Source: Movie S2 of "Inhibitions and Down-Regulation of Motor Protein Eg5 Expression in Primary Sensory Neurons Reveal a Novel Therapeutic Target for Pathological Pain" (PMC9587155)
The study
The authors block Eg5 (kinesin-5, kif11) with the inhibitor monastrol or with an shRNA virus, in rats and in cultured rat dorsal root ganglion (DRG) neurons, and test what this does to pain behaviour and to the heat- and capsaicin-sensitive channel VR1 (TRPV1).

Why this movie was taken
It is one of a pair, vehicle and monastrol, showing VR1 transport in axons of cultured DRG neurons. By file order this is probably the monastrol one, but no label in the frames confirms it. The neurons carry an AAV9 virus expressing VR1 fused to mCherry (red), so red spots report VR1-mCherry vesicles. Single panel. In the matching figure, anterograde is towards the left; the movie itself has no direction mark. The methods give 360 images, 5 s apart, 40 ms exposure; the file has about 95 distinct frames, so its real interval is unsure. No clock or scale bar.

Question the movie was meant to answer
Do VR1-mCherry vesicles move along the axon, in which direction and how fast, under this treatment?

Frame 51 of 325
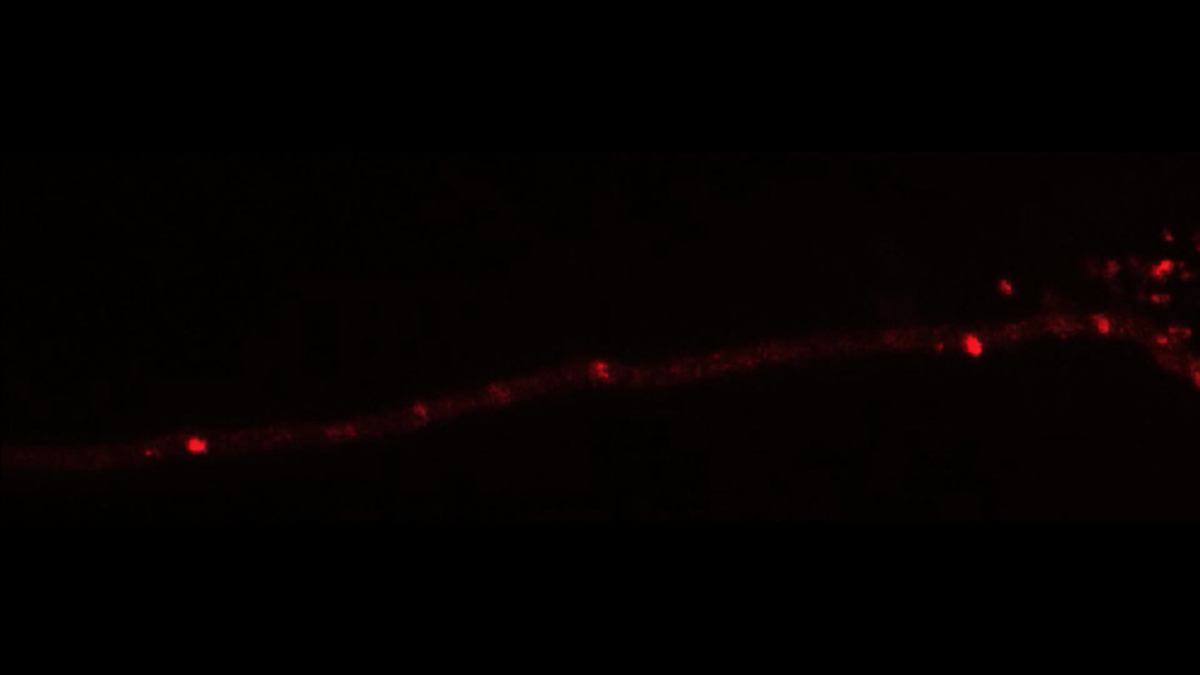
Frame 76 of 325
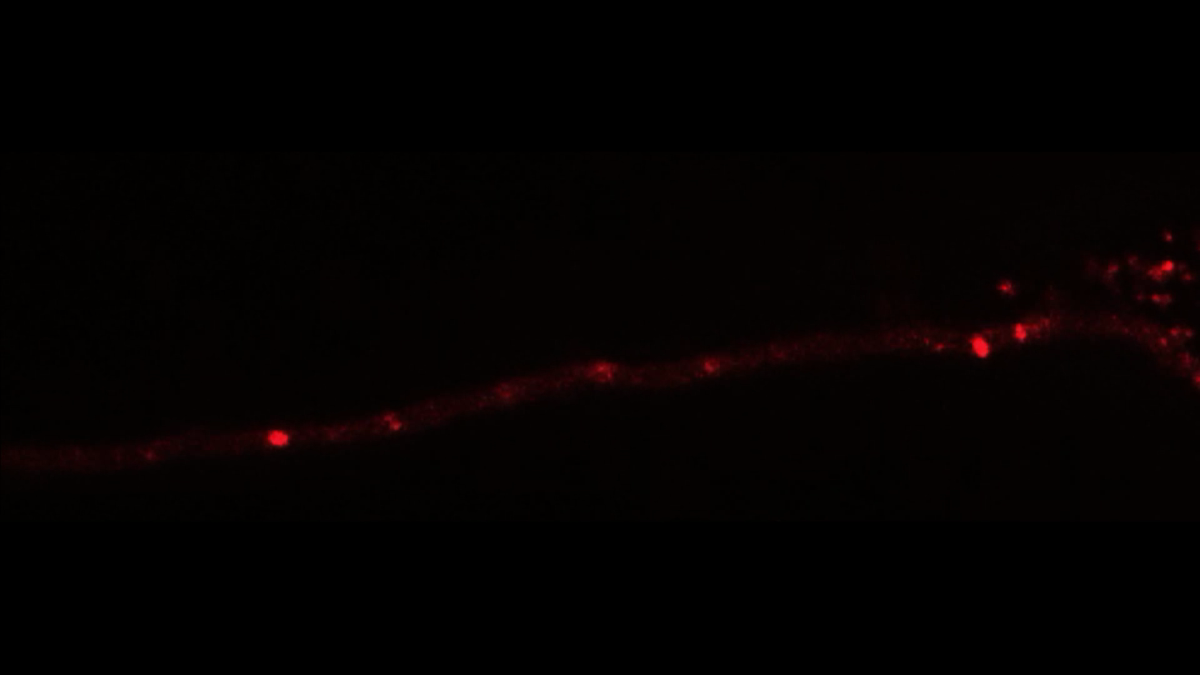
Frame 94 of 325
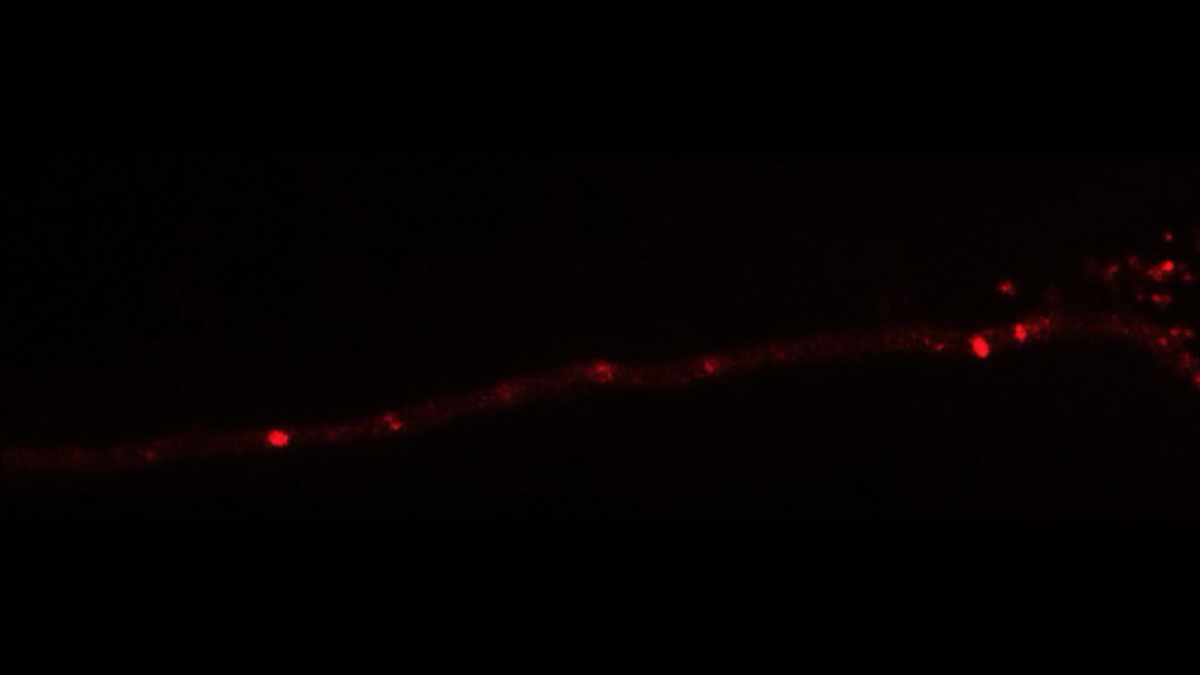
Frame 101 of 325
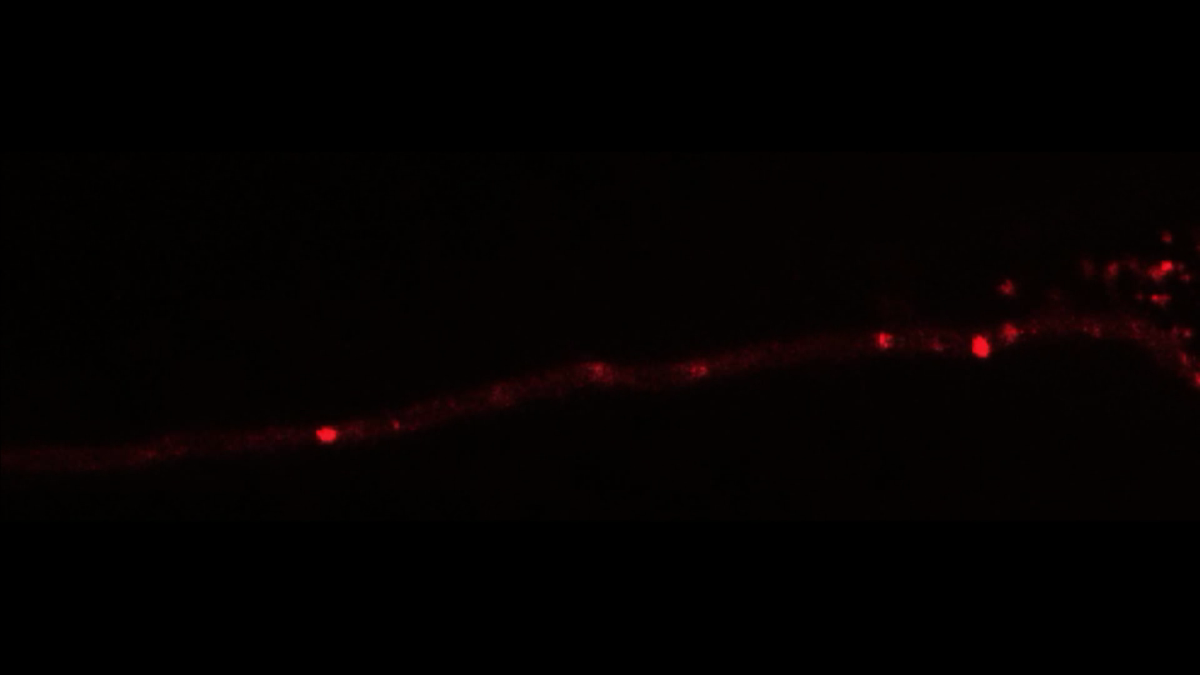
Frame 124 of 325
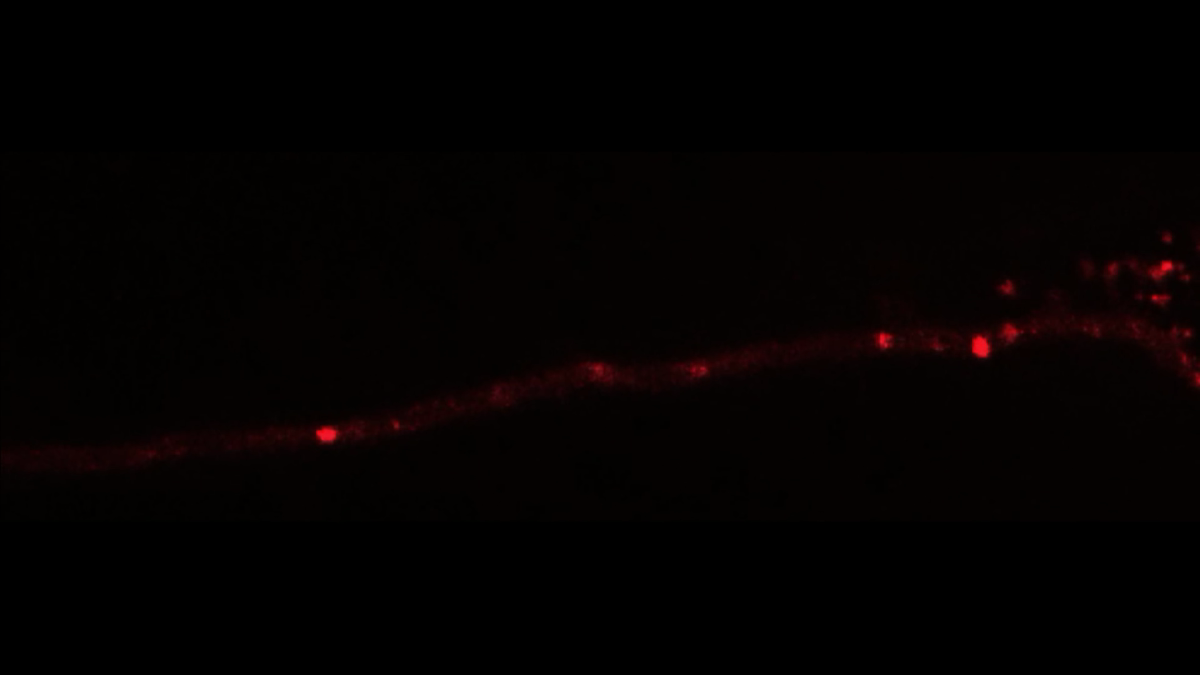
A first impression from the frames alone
One small VR1 vesicle may run outward at a nearly constant pace along almost the whole imaged axon, without a resolvable stop. The notes start this vesicle's run at frame 101 and treat each jump separately. Linking the spot near the crowded end at frame 51 to the one beside the bright counterpart at 76, and then to the sharp spots at 101, 126-130, 151, 176, 201, 226, 251 and 276-280, gives a single trajectory. By eye, each exposure adds about 7 to 13% of the field length, and the spot covers about nine tenths of the axon. The next step would carry it out of view, and it is absent at 301. It must pass the counterpart, the central cluster, the large carrier and the outer cluster, yet no step is much shorter than the rest. Regular steps make chance appearance by refocusing of unrelated puncta unlikely. Inference: a highly processive carrier, kinesin-driven if the crowded end faces the soma. If this is the monastrol movie, at least one VR1 carrier travels outward steadily despite Eg5 inhibition. Identity is still inferred across jumps.

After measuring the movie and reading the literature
One VR1 carrier runs steadily down the axon
A single fluorescent packet of the heat- and capsaicin-sensing channel VR1 travels outward along almost the whole imaged nerve fibre in about 45 seconds, and it is the very packet the authors already marked with arrows in their figure.

What cannot be tested comes first. The file keeps one image every 5 s, so the identity of a spot between images is inferred, and a stop of about two seconds would not show. The claim concerns one carrier in one axon.

Within those limits the first reader's link holds. The file contains 13 real exposures. From frame 51 to 276 a small spot moves from x = 1104 to x = 31 of 1200 pixels, in steps of 7-13% of the field, then is gone. A line fits its position with R2 = 0.998. Chains this long were not reached in 2000 shuffles and 2000 random shifts. Because those search limits were set after seeing the track, they were varied: with wider limits 1 of 1000, and with very loose ones 1-2 of 500, random sets matched it.

Two links are delicate. At frame 176 the spot touches a large inward-moving carrier but is resolved beside it. At frame 76 it may be hidden behind a bright blob, the visible spot being another, slower vesicle. The pace is steady on average, but single steps range from 1.2 to 2.2 um/s.

The source paper settles what this is. Fig. 4J, 'Mon', marks a vesicle at 0, 10, 20, 30 and 40 s. All five arrows, mapped to the movie, fall within 6 pixels of the spot in exposures 51, 101, 151, 201 and 251. It is the authors' representative vesicle, in the monastrol movie, moving in their anterograde direction. With their scale bar it runs 77 um in 45 s, 103 um/min, close to their monastrol mean of 93.5.

It is not typical of its own movie. Four other leftward tracks, linked by hand and less certain, average 11-47 um/min, and two large carriers go the other way unevenly. The vehicle movie has one outward carrier, about 43 um/min on a rough scale, uneven (CV 0.42) and slowing at the end. Fewer pauses under monastrol, as reported for NaV1.8 vesicles under paclitaxel, is therefore only a thought: one vesicle per condition cannot show it, and the other monastrol tracks speak against it.

Seen: a carrier running outward in the monastrol movie. Untested: its motor, and whether Eg5 inhibition caused its speed. All six supplementary figures were viewed and none shows such tracks. The finding is real, ordinary and already plotted.

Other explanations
1. Chance linking of unrelated puncta: about 3%. Against: chance tests and the authors' own arrows. For: 3-6 detected spots per exposure, 5 s gaps, and with very loose gates up to 2 of 500 random sets reach the same length.
2. Same vesicle, but hidden behind the 979 blob at frame 76: about 40%, compatible with the best explanation. For: a spot persists at 1012 and seems to continue as 980, 977, 959; the steps become more even. Against: the blob is not clearly larger at 76 (333 px, against 309 at 51 and 347 at 101).
3. Drift or stage motion: under 1%. Puncta near 601 and 940 stay put and other carriers move right.
4. A monastrol-specific steadiness: not testable with one vesicle per condition; the other leftward tracks under monastrol are uneven, which speaks against it.

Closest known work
PMC9587155 (source, opened): same vesicle, same movie, arrows in Fig. 4J, mean speed in Fig. 4K. Left over: only the step-by-step speeds.
PMC9970094 (opened in part): NaV1.8 vesicles in cultured DRG axons, anterograde, median 0.79 um/s rising to 1.25 with 25 nM paclitaxel, with fewer and shorter pauses. Same cell type and measurement; differs in channel and drug, and it measures pauses.
PMC5132087 (abstract only): BACE1-mCherry moving with KIF1A in both directions in SCG axons.
Nothing new remains for the main finding.

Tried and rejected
Chance controls by shuffling, shifting and mirroring, then with five gate settings and the resolved frame-176 spot included: only wide gates reach the observed length, rarely. The automatic chain first picked the large carrier at frame 176; a zoom showed a separate small spot. A free fit of the vehicle arrows could not choose the exposures; eyeballed landmarks put them at 764, 602, 494, 302 and 173 against the carrier at 746, 598, 482, 310 and 181, up to 18 px off. Literature searches found no closer live TRPV1 transport study.

